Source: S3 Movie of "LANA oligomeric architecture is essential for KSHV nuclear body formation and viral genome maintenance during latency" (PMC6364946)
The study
LANA binds the terminal repeats of the KSHV genome, which persists as an episome in the nucleus of latently infected cells. The authors compare wild-type LANA with a mutant of its oligomerization interface, using imaging and assays of the viral genome.

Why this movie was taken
It follows LANA in living cells through mitotic division. The cells are human iSLK cells stably carrying the KSHV BAC16 genome with RFP fused to the N-terminus of wild-type LANA. Red is RFP-LANA, drawn as solid computed surfaces. Green is probably GFP expressed from the bacmid; the caption does not say. It is a single-panel 3D reconstruction of deconvolved confocal stacks, and the view is rotated, so some apparent motion is the viewpoint. Methods give stacks 26 µm thick (34 sections, 0.8 µm steps), taken every 10 min; whether this interval applies here is unsure. Axes are in µm; no clock is printed.

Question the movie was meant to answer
How are the RFP-LANA structures arranged in three dimensions, and what happens to them when a cell divides?

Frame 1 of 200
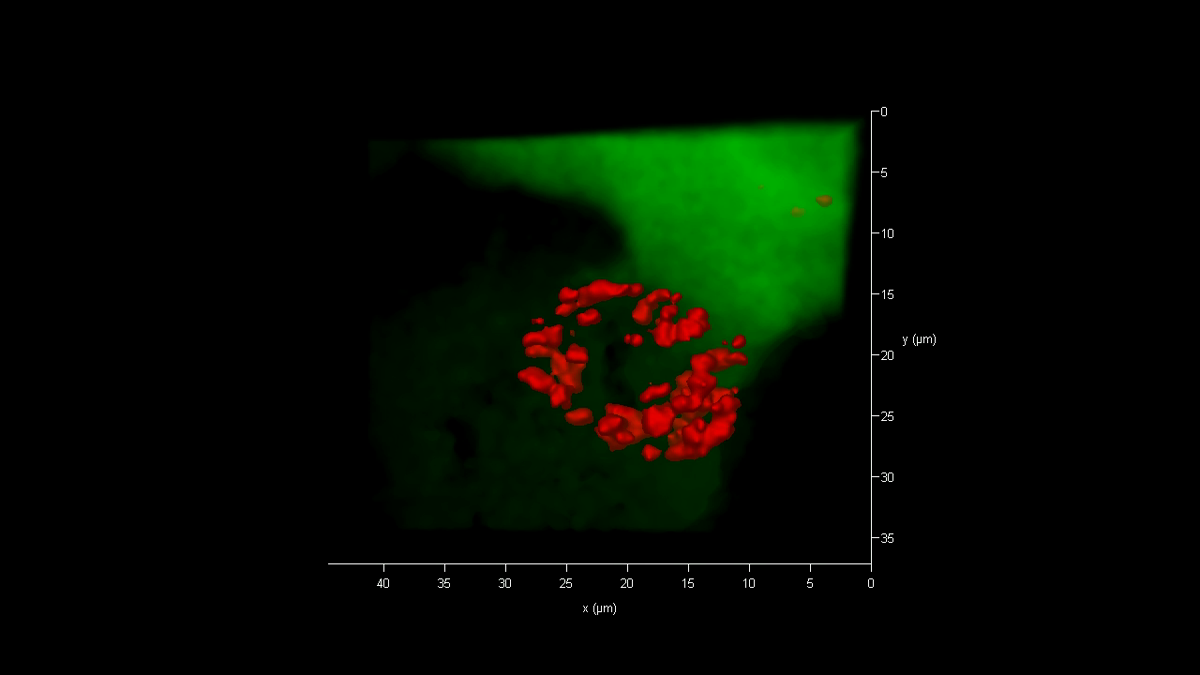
The system is a latently infected human cell in which KSHV persists as circular episomes that must be copied and inherited with the host's chromosomes. From other work, LANA dimers bind the terminal repeats through their C-terminal domain and oligomerize there, while the LANA N-terminus docks on the H2A-H2B surface of nucleosomes. This bridge tethers viral genomes to host chromatin, so they can ride mitotic chromosomes into daughter nuclei. The movie asks how wild-type LANA assemblies are arranged in space, and whether they persist and are shared out at division.

Now RFP-LANA is concentrated in dozens of discrete, irregular bodies, from under 1 to several µm long, within an area about 18 by 15 µm, the size expected of a nucleus. They lie mostly toward its periphery, unevenly, with a sparse centre. The larger bodies probably hold several episomes each, though surface thresholding can fuse neighbours and hide diffuse LANA. The cell is most likely still undivided and in interphase, but without a DNA marker an early mitotic chromosome ring cannot be excluded. Its probable GFP is dim, whereas the adjoining cell is bright yet shows only a few tiny LANA specks here, suggesting that expression differs between cells.

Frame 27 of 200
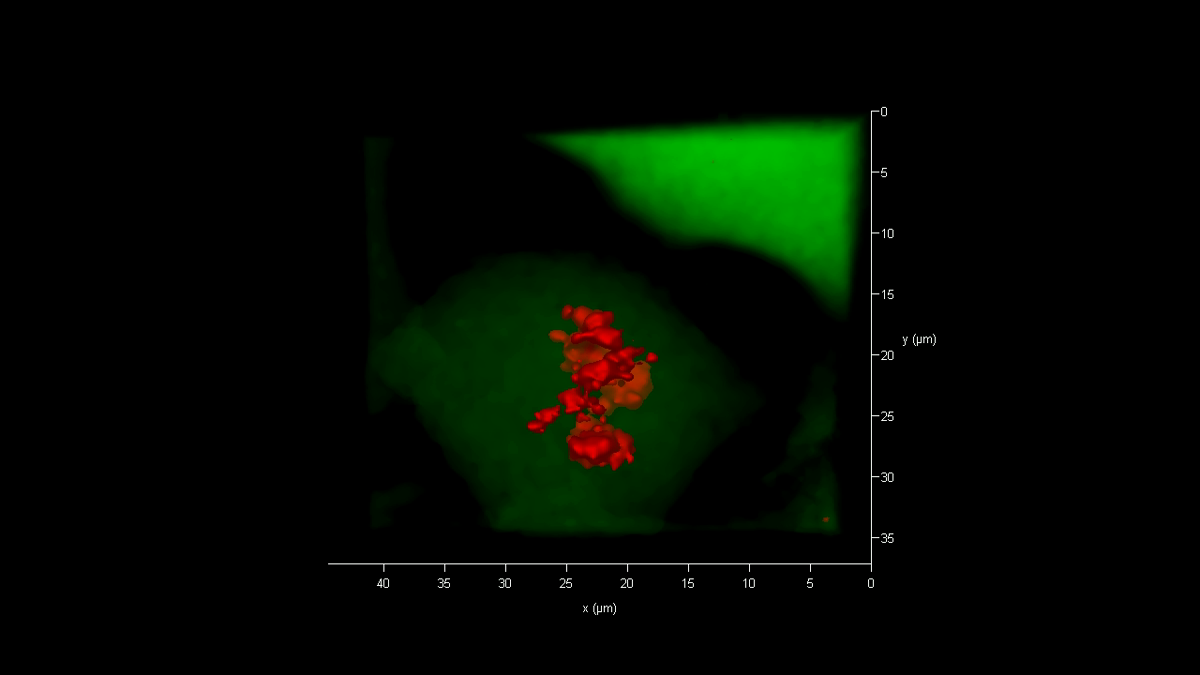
The cell has entered mitosis, and its LANA bodies have been gathered into a single metaphase-like band. For most of the interval the hollow peripheral arrangement holds even as the nucleus shifts, which favours interphase, or at latest prophase, at the start over a prometaphase ring. The cell then draws away from its bright neighbour and rounds up. Next, LANA collapses into two uneven arms around a clear centre, and these come together rather than separate, so this is probably prometaphase congression, not anaphase.

LANA now forms an irregular band about 13 µm long across the middle of the cell, with a few pieces projecting from it. The bodies stay discrete although the nuclear envelope has presumably broken down, as expected if LANA holds episomes on chromosomes that spindle microtubules are aligning. Chromosomes and spindle are unlabelled, and view rotation may exaggerate the band's narrowness. Individual bodies cannot be traced, so some may have fused or merely been packed together.

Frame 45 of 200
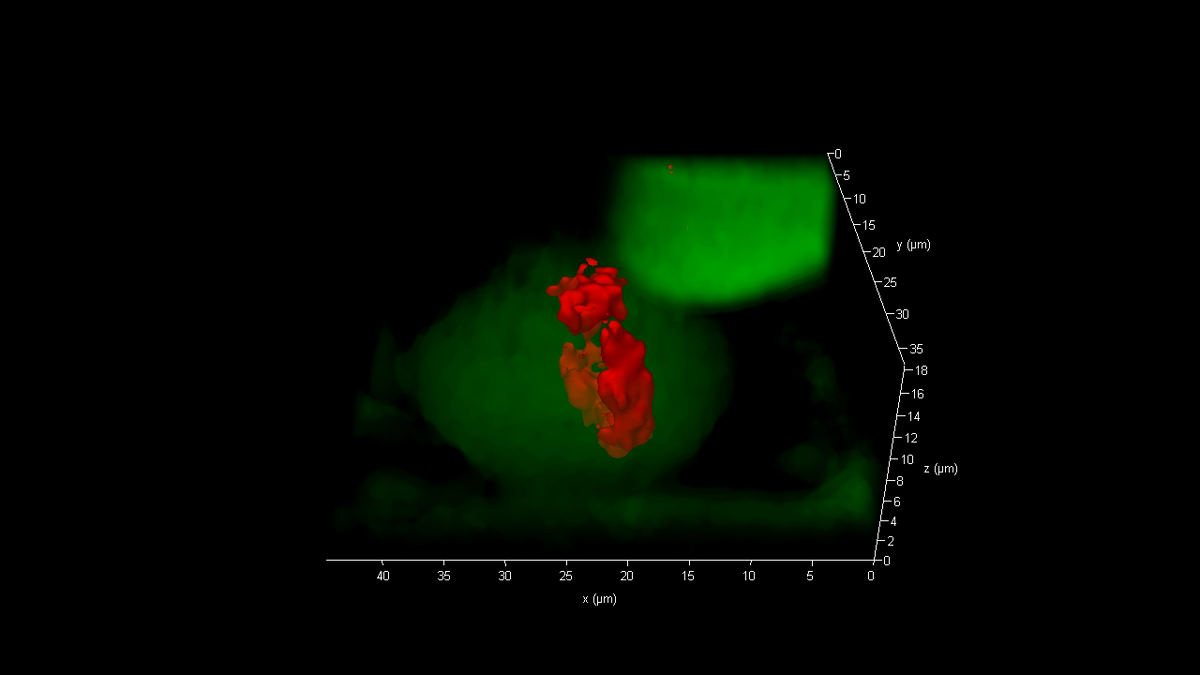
The cell rounds further, and LANA packs into a tighter band as outlying bodies are drawn in, consistent with chromosomes finishing alignment. The bright neighbour also retracts and takes on a smoothly convex edge in this step, so it may be rounding too. These changes come early. Afterwards the cell outline and LANA masses hold their form while the view tilts, so the biology seems paused at one time point, and the apparent approach of the bright neighbour and splitting of LANA come from the changing viewpoint.

The tilt shows that the band is the edge of a plate: LANA stays narrow along the cell's long axis but extends through its depth. This weakens the earlier worry that the narrowness was a viewing effect. Large masses lie around a gap, suggesting an uneven ring, as expected if episomes ride chromosome arms arranged around a central spindle. The spindle probably runs along the cell's long axis, through the plate.

The rounded cell rises above a thin, dim layer near the substrate, probably flat neighbouring cells or its own retained adhesions. No segregation is visible yet.

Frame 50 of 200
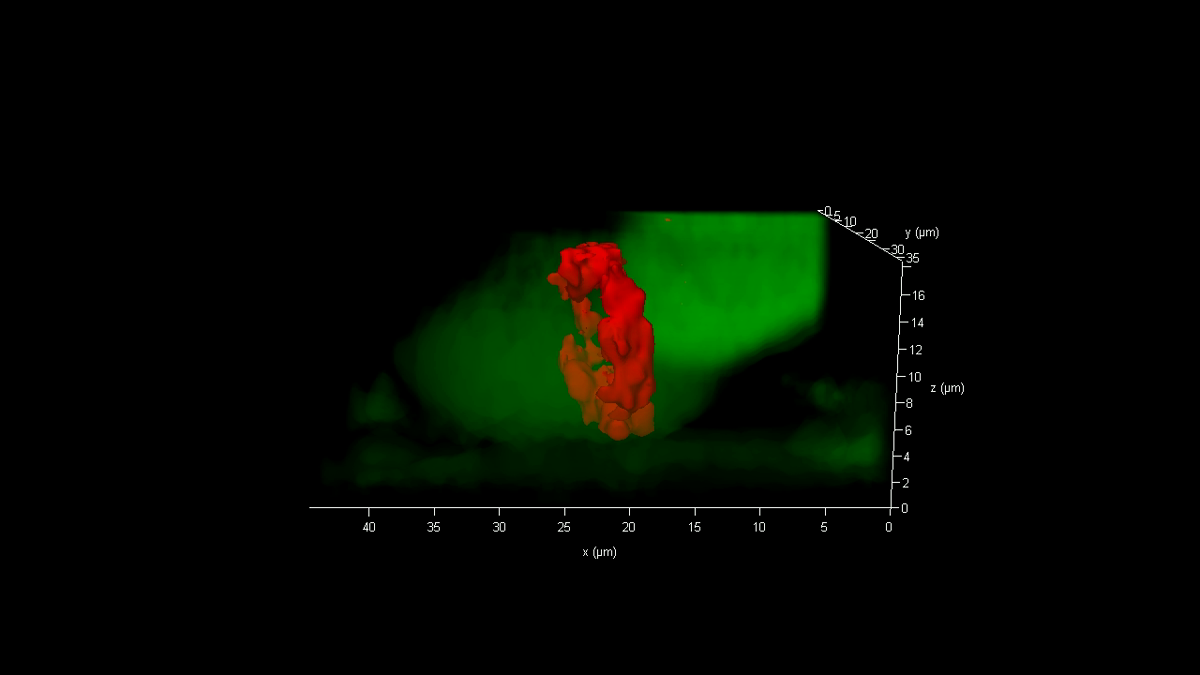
The cell appears to stay in metaphase, with no detectable biological change: its outline and LANA masses keep their form while the view tilts almost side-on, so this is probably still one time point.

The new angle strengthens the uneven-ring reading. Masses that had looked separate now line up as an upright arch, with near and far arms around a gap and more LANA below, although overlap along the line of sight could hide breaks. The structure stands roughly perpendicular to the substrate, spanning much of the rounded cell's height, and its upper edge may be cut off by the top of the imaged volume.

A plate standing this way implies a spindle lying roughly parallel to the substrate. In other adherent cells, cortical force generators guided by matrix adhesion set this orientation, so that both daughters stay attached. LANA's uneven thickness around the ring suggests that episomes are clustered on some chromosomes more than others, but chromosomes are unlabelled.

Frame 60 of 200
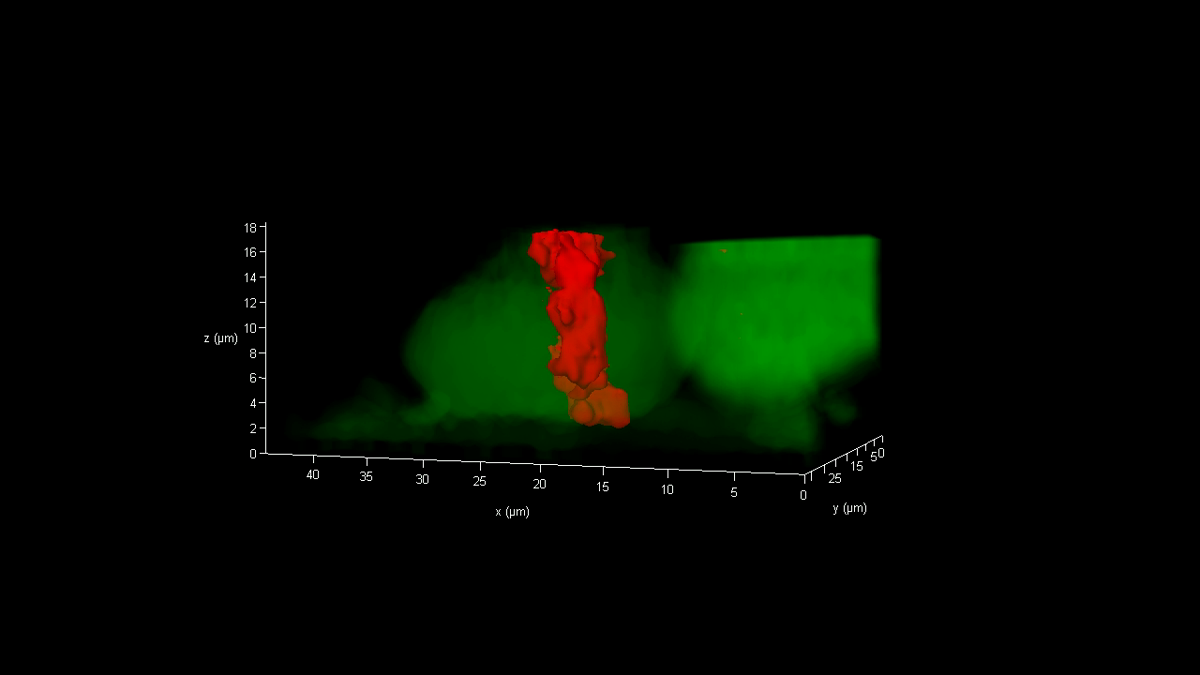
The cell still appears held in metaphase. LANA masses keep their relative form while the view swings around the cell, so this is probably the same time point rather than progress toward anaphase.

The new angle tests the ring reading and supports it. The near and far arms slide into line and the gap closes, leaving one column about 5 µm thick and 15 µm tall. Both arms therefore lie in nearly one plane, as expected if LANA holds episomes on chromosomes gathered at the spindle equator. The lowest masses sit slightly to one side, so the plate is bent or incompletely aligned. Its flat top reaches the volume's ceiling, so some LANA may be missing.

Cytoplasm is now clear on both sides of the plate, with more on the side away from the bright neighbour. No LANA surface appears toward either presumed pole, suggesting that few large episome clusters were left off the plate; smaller ones could fall below threshold.

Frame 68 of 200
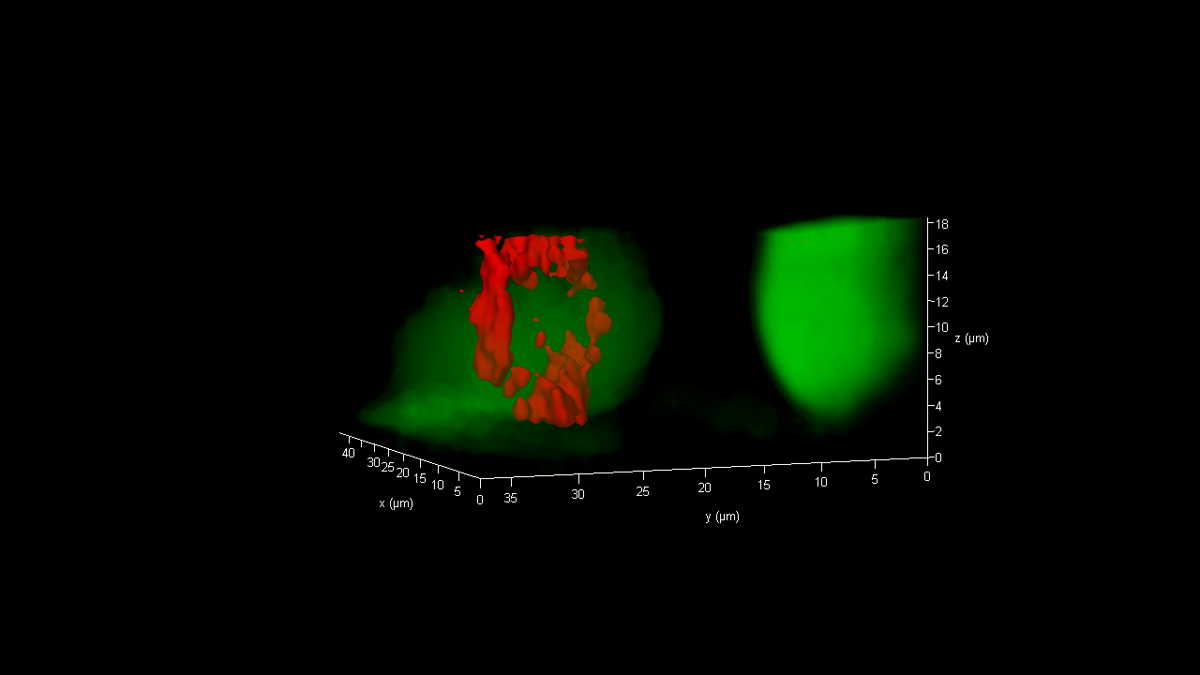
The cell still appears to be in metaphase at the same time point; the turning view opens the edge-on column into a nearly complete LANA ring, confirming the earlier ring reading. The ring is about 14–15 µm tall around a largely empty centre, continuous and thick on one side but thin and broken on the other, so viral genomes are probably loaded unevenly around the plate.

Several masses at the top and bottom are drawn out as fingers pointing roughly toward or away from the centre. In other human cells, chromosomes form a rosette around the spindle, with centromeres inward and arms outward. LANA's pattern fits episomes held along those arms, with spindle microtubules through the hole, though LANA-poor chromosomes could also lie there unseen.

A few tiny LANA bodies sit inside the hole, and one speck lies just outside the thick side. While the plate is still nearly edge-on, this speck stays within about 1 µm of the column, so it lies beside the rim rather than toward a pole; large clusters still appear confined to the ring.

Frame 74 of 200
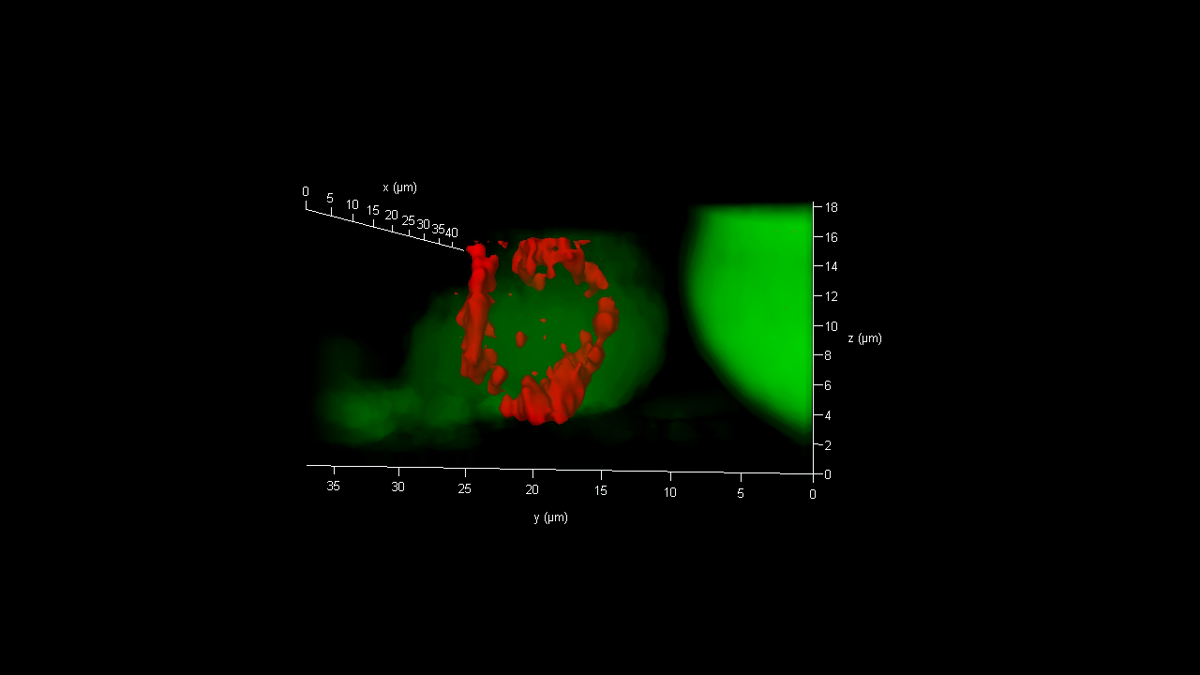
The cell still appears to be in metaphase with no detectable biological change: the same LANA masses keep their order around the plate while the view turns closer to face-on, so this is probably still one time point.

Seen along the presumed spindle axis, LANA forms an open ring roughly 12 µm across and somewhat taller, around a wide centre. The arm that looked thick is now a slender, nearly straight wall, so much of its apparent bulk was depth along the spindle axis. The opposite side looks more continuous, and a gap opens near the upper end of the straight arm. The earlier claim of one thick and one broken side was therefore partly a viewing effect, although loading remains patchy.

Several small LANA bodies now lie clearly separated within the hole, and the outlying speck persists. They may be small episome clusters on inner chromosome regions or untethered LANA; without a chromosome marker, these cannot be distinguished.

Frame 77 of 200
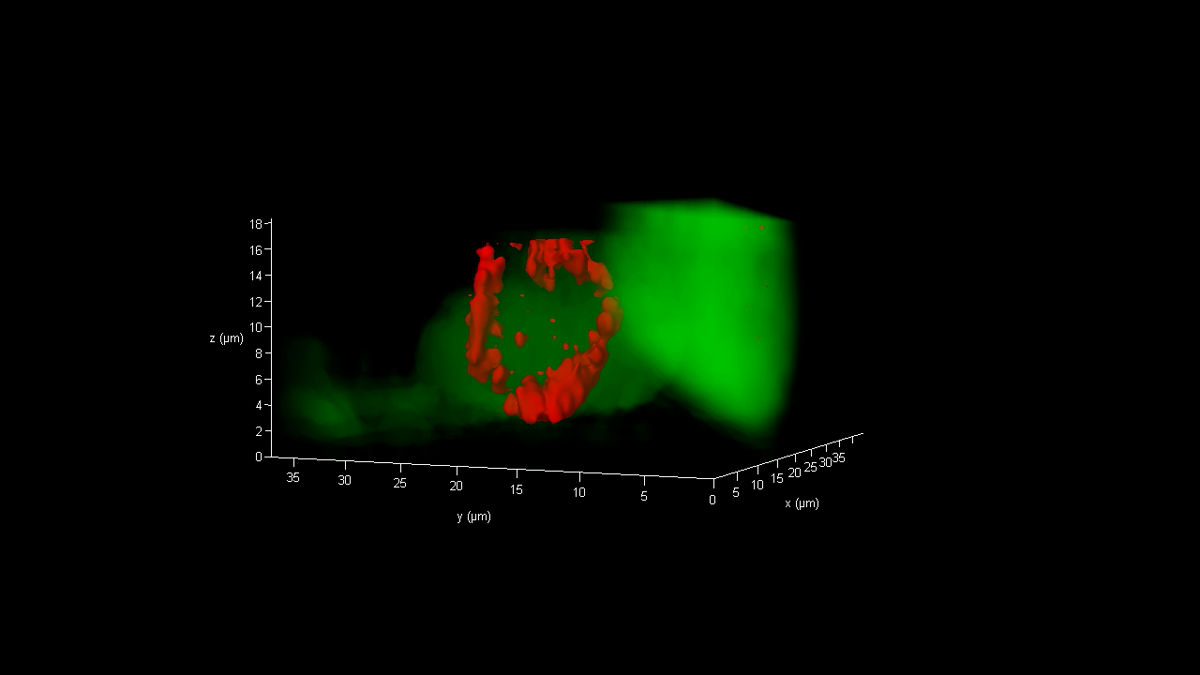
The cell still appears to be in metaphase with no detectable biological change. The LANA bodies keep their order around the plate as the view turns, so this is probably the same time point. The ring's width stays close to 12 µm, as expected for a fairly flat ring seen near face-on. The gaps beside the straight arm and on the opposite side persist, which favours real patchiness in LANA over masses hidden by overlap. The small LANA bodies within the hole shift little relative to the rim, so they probably lie near the plate rather than far toward a pole, although the turn is too small to settle their depth.

The bright neighbour only passes in front of the ring; it has not moved in or fused. Its flat faces show that the imaged volume cuts through it, so this view alone cannot show its whole LANA content. A wider-field companion movie that includes these same cells takes in its full outline and still finds only a few tiny LANA specks, which supports a real difference between the two cells in LANA or in the number of episomes above threshold.

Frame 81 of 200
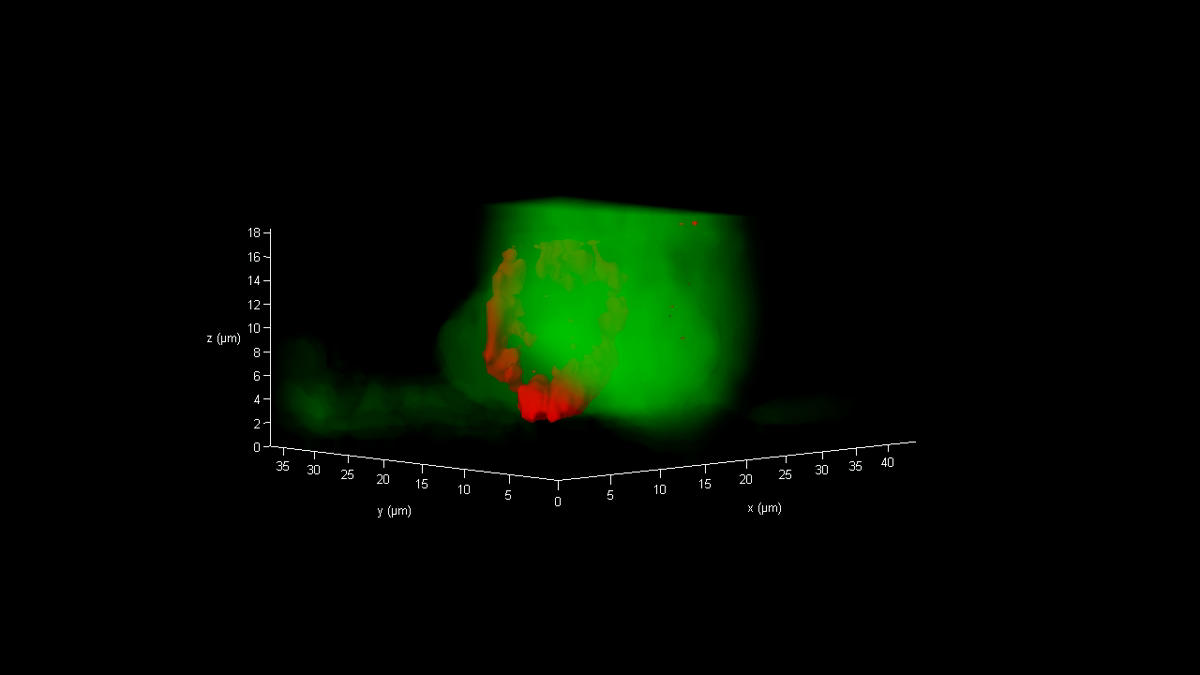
The dividing cell still appears to be in metaphase, with no detectable biological change. The LANA ring keeps its height, width and order of masses, including the gap near the top of the straight arm, so this is probably the same time point seen from a turning viewpoint. LANA seems to fade over much of the ring only because the bright neighbour now lies in front of it. This is not unloading of LANA from viral genomes, and the masses that remain unobscured, at the bottom of the ring, are as solid as before.

The turn tells more about the neighbour. It has a curved flank and underside and reaches the top of the imaged volume, so it is as tall as the mitotic cell or taller, and its brightness probably includes a contribution from thickness as well as GFP level. The wider companion movie shows it changing from a spread cell to a smooth lens shape at this stage, so it is probably rounding toward its own mitosis. Its few LANA specks remain scattered, with no ring or plate.

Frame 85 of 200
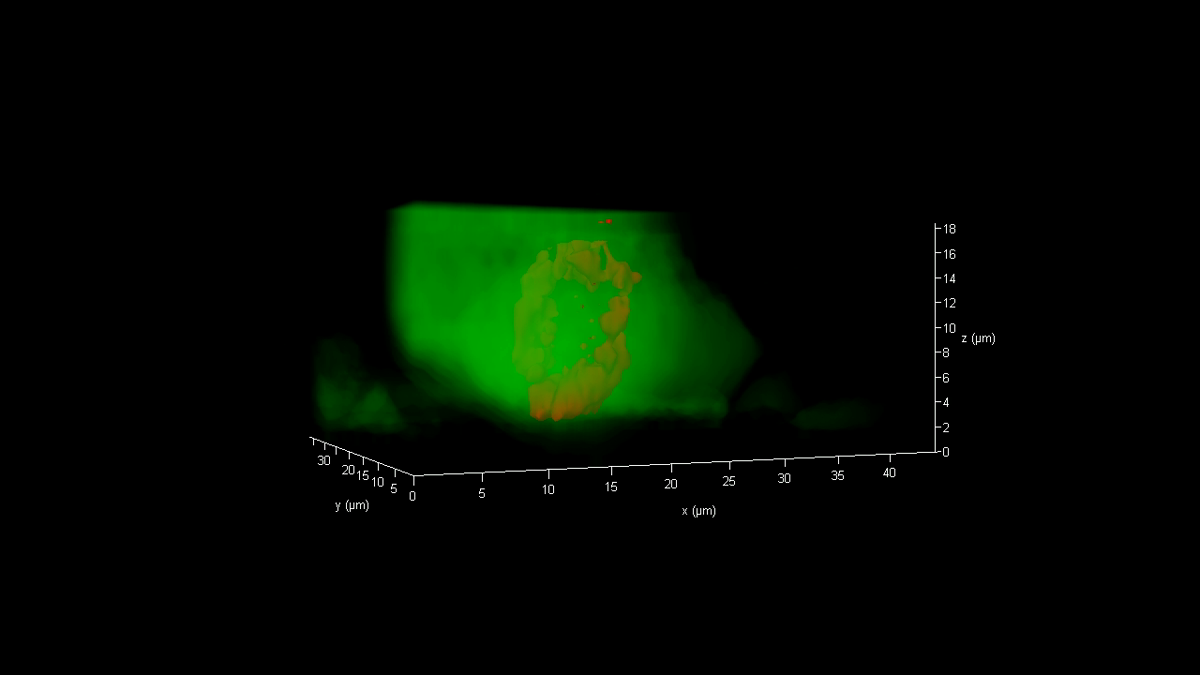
The dividing cell still appears to be in metaphase, with no detectable biological change. LANA bodies keep their order around the ring, whose height stays near 14 to 15 µm while its width shrinks from about 12 to 10 µm, as expected for a flat plate turning away from face-on rather than chromosomes closing in.

The turn separates two sets of LANA specks by parallax. Several within the hole move with the rim, strengthening the case that they lie near the plate. At least three others, now seen inside the hole or along its edge, belong to the bright neighbour and have slid across in front, so they should not be counted as episomes in the mitotic cell.

A tapering flank, probably the mitotic cell's cytoplasm on the side away from the neighbour, now emerges. It shows no large LANA body, so episome clusters still appear confined to the plate. Along its lower edge, LANA remains bundled into finger-like masses, consistent with loading along chromosome arms.

